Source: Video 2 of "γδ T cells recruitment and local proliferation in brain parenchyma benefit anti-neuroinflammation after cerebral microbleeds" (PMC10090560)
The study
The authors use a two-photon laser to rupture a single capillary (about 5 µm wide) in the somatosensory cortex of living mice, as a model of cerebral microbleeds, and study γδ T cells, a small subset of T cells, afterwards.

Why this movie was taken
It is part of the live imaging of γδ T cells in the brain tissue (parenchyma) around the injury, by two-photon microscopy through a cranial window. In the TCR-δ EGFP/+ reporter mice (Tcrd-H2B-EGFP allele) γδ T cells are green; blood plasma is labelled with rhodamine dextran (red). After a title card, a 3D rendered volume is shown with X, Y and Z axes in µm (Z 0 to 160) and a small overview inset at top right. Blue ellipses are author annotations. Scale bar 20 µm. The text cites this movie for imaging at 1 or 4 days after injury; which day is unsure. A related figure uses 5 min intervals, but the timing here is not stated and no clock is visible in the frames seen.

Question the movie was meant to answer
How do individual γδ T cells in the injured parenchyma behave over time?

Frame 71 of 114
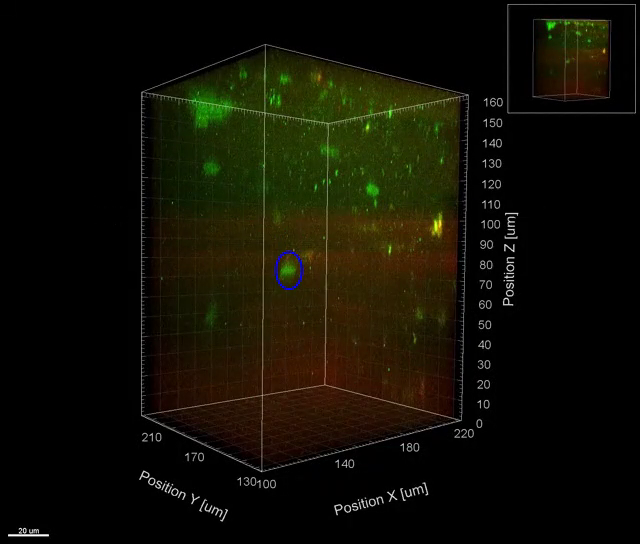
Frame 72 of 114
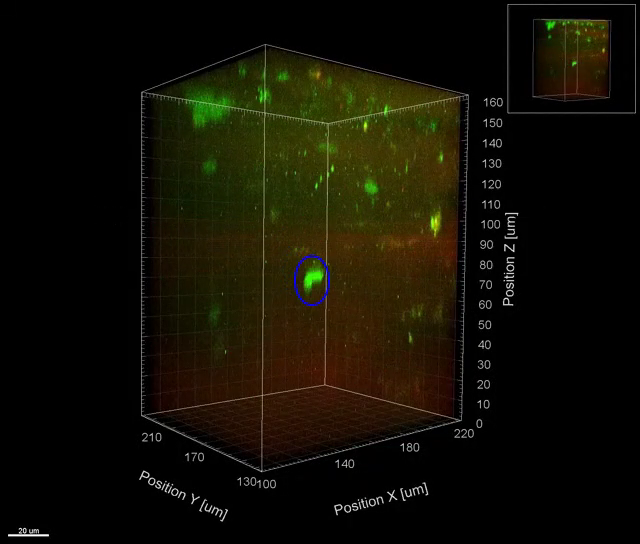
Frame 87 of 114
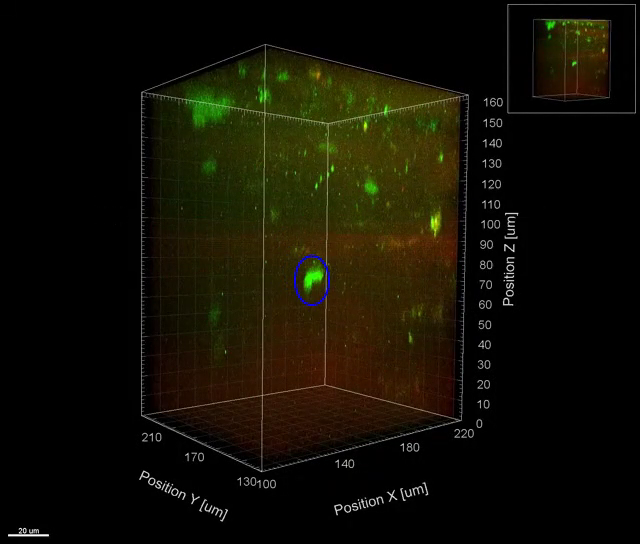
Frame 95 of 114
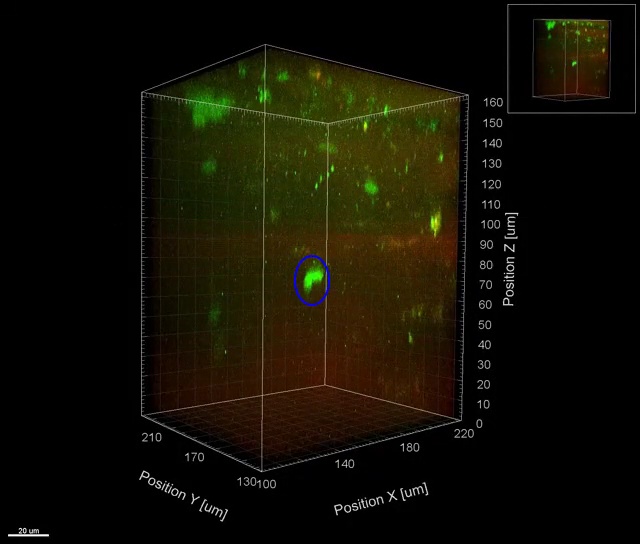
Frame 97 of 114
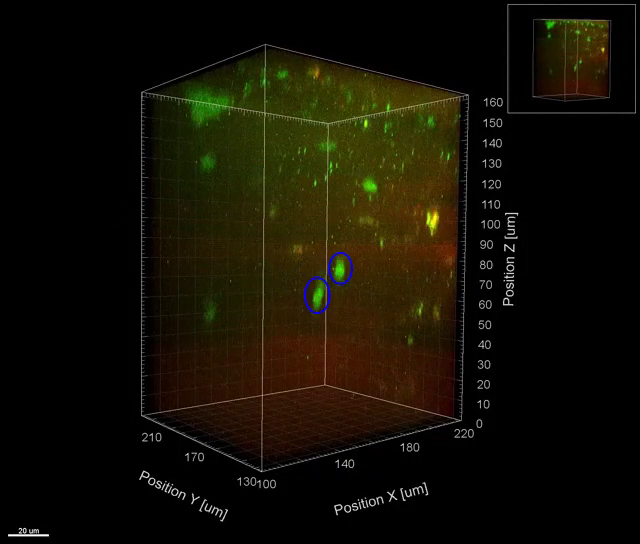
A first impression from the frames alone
One bright, two-armed chromatin body is replaced by two similar EGFP-positive nuclei along the same diagonal. Seen: a single bent EGFP body is present through frame 95, and by frame 97 two separate, dimmer bodies lie about 17 µm apart in this view (notes). The line joining them runs along roughly the same diagonal as the two arms. The notes estimate a near-equal EGFP split and a sum close to that of the bent body. Established: H2B-EGFP labels chromatin, so a late-mitotic cell should give two equal masses that separate along the spindle axis. Inference: a γδ T cell dividing inside injured cortex is the best-supported reading, and the matching axis is extra support that the notes did not use. Two touching γδ T cells that then part would also keep the axis and the summed signal. A dying cell fragmenting its condensed chromatin is less likely, because the two products are large and similar. No frame shows the chromatin parting.

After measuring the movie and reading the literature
Two-lobed green nucleus becomes two separate nuclei
In injured mouse cortex, one bright two-lobed immune-cell body (1 event in 1 of 3 movies) is followed, one time step later, by two separate nuclei of similar brightness; the authors already show this as a cell division, but four snapshots cannot tell a division from two touching cells parting.

The deciding tests are missing: this file has no raw intensities, no intermediate time points and no mitosis marker. All statements rest on one event in one movie.

The reporter puts EGFP on chromatin, so a dividing γδ T cell should turn one mass into two equal masses. The observation itself holds. The tissue movie contains four real images, each held for many frames. In the third, a bright bent body is present until frame 96; at frame 97 two separate nuclei replace it, 33 pixels or about 17 µm apart in this view.

The bent body is better described as two lobes than as one. The lobes carry 24.4k and 28.1k units, the later nuclei 26.4k and 29.3k. Pixel sums instead fall by a quarter, though the bent body is clipped. The axis match is loose: 59 degrees from vertical for the lobes against 39 for the nuclei, or 35-53 by outline. The same facts fit two complete nuclei that merely touched; the lower lobe already resembles the later lower nucleus.

The link to the earlier dim nucleus is weak. From the second to the third image the circled signal rises 3.4 to 5.1-fold and moves about 13 µm, while five static reference bodies change by 0.65 to 1.35. Assumed display gammas do not remove the jump. Histone label should not rise so much in five minutes. However, one moving surface body, if it is a single cell, rose up to 1.75-fold and then dimmed 3.3 to 3.9-fold in one step. Rendered brightness is therefore not a safe identity test for moving cells, and I hold the 'wrong mother' reading at 45%.

Video 3 shows circled cells in contact with others, and the paper gives a mean speed of 0.38 µm/s at five days. Yet surface bodies followed here shift at most about 18 pixels per step, and no bright pair is seen beforehand, which count against newcomers. Neither of the two other movies shows a split.

The source paper already reports this event as division in Fig 2J, omitting the first image, and draws it in Fig 7. Its 98.9% Ki67 positivity makes division plausible without marking mitosis. Skin H2B-EGFP imaging resolved mitotic stages; nothing comparable exists here. I give division at this step 45%, touching cells parting 43%, display effects 8% and fragmentation 4%. Nothing biologically new remains beyond a caution about how firmly this movie shows a division.

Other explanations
1. Two bright γδ T cells (possibly earlier sisters) in contact, then parting (about 43%).
- For: each lobe has the signal, and the lower one the shape, of a later nucleus. The jump from state 2 suggests new cells. In Video 3 the circle shifts about 57 px (40 µm) in one interval to lie beside another cell, and a later circle encloses another contact; that movie's own cell identity is also unproven. Paper: mean speed 0.38 µm/s at 5 days, so links over 5 min are weak.
- Against: no equally bright separate pair is seen at that depth in state 2, so both must arrive together. Followed surface bodies shift only a few to about 18 px per step, far less than that mean speed implies.

2. Rendering, clipping or display range as the whole cause (about 8%).
- For: red/green balance changes, state 3 is clipped, projections are not true EGFP, and one moving body swung several-fold.
- Against: static reference bodies do not jump; two separate bodies are clear in state 4.

3. Dying nucleus fragmenting (about 4%).
- For: bright, condensed look.
- Against: only two large, similar products. No death marker was used in this movie.

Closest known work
- PMC10090560 (source, opened; nearest): the same event, shown and called division. Left over here: the lobe, axis and brightness measurements only.
- PMC5033459 (opened at passages): intravital two-photon imaging of H2B-EGFP epidermal mitosis, every 6 min, with staged chromatin and division axis from daughter nuclei. Same reporter logic; differs in cell, tissue and in showing intermediate stages.
- PMC10354011 (opened at passages): γδ T cells in traumatic brain injury; the words searched gave no imaging of their division.
- Eight literature searches gave no second movie of γδ T cell division in brain; titles and openings only.

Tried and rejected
- Watershed to separate the lobes failed: one seed took nearly all pixels, so its ratios near 100 are not used. The two-Gaussian fit gave the same answer from three starts.
- Whole-view registration gave zero shift, but fixed axes dominate it, so it does not exclude drift. Static reference bodies shift by a few pixels.
- Assumed display gammas from 0.45 to 2.2 did not remove the state 2-3 jump; they cannot model a change of display range.
- A fixed window at (262,95) suggested a body present only in state 3. Viewing showed a body moving through, so it was followed by position instead. That result went against my identity argument and lowered it.
- No two equally bright bodies were found at that depth in states 1-2.
- Video 1: no split in sampled frames.

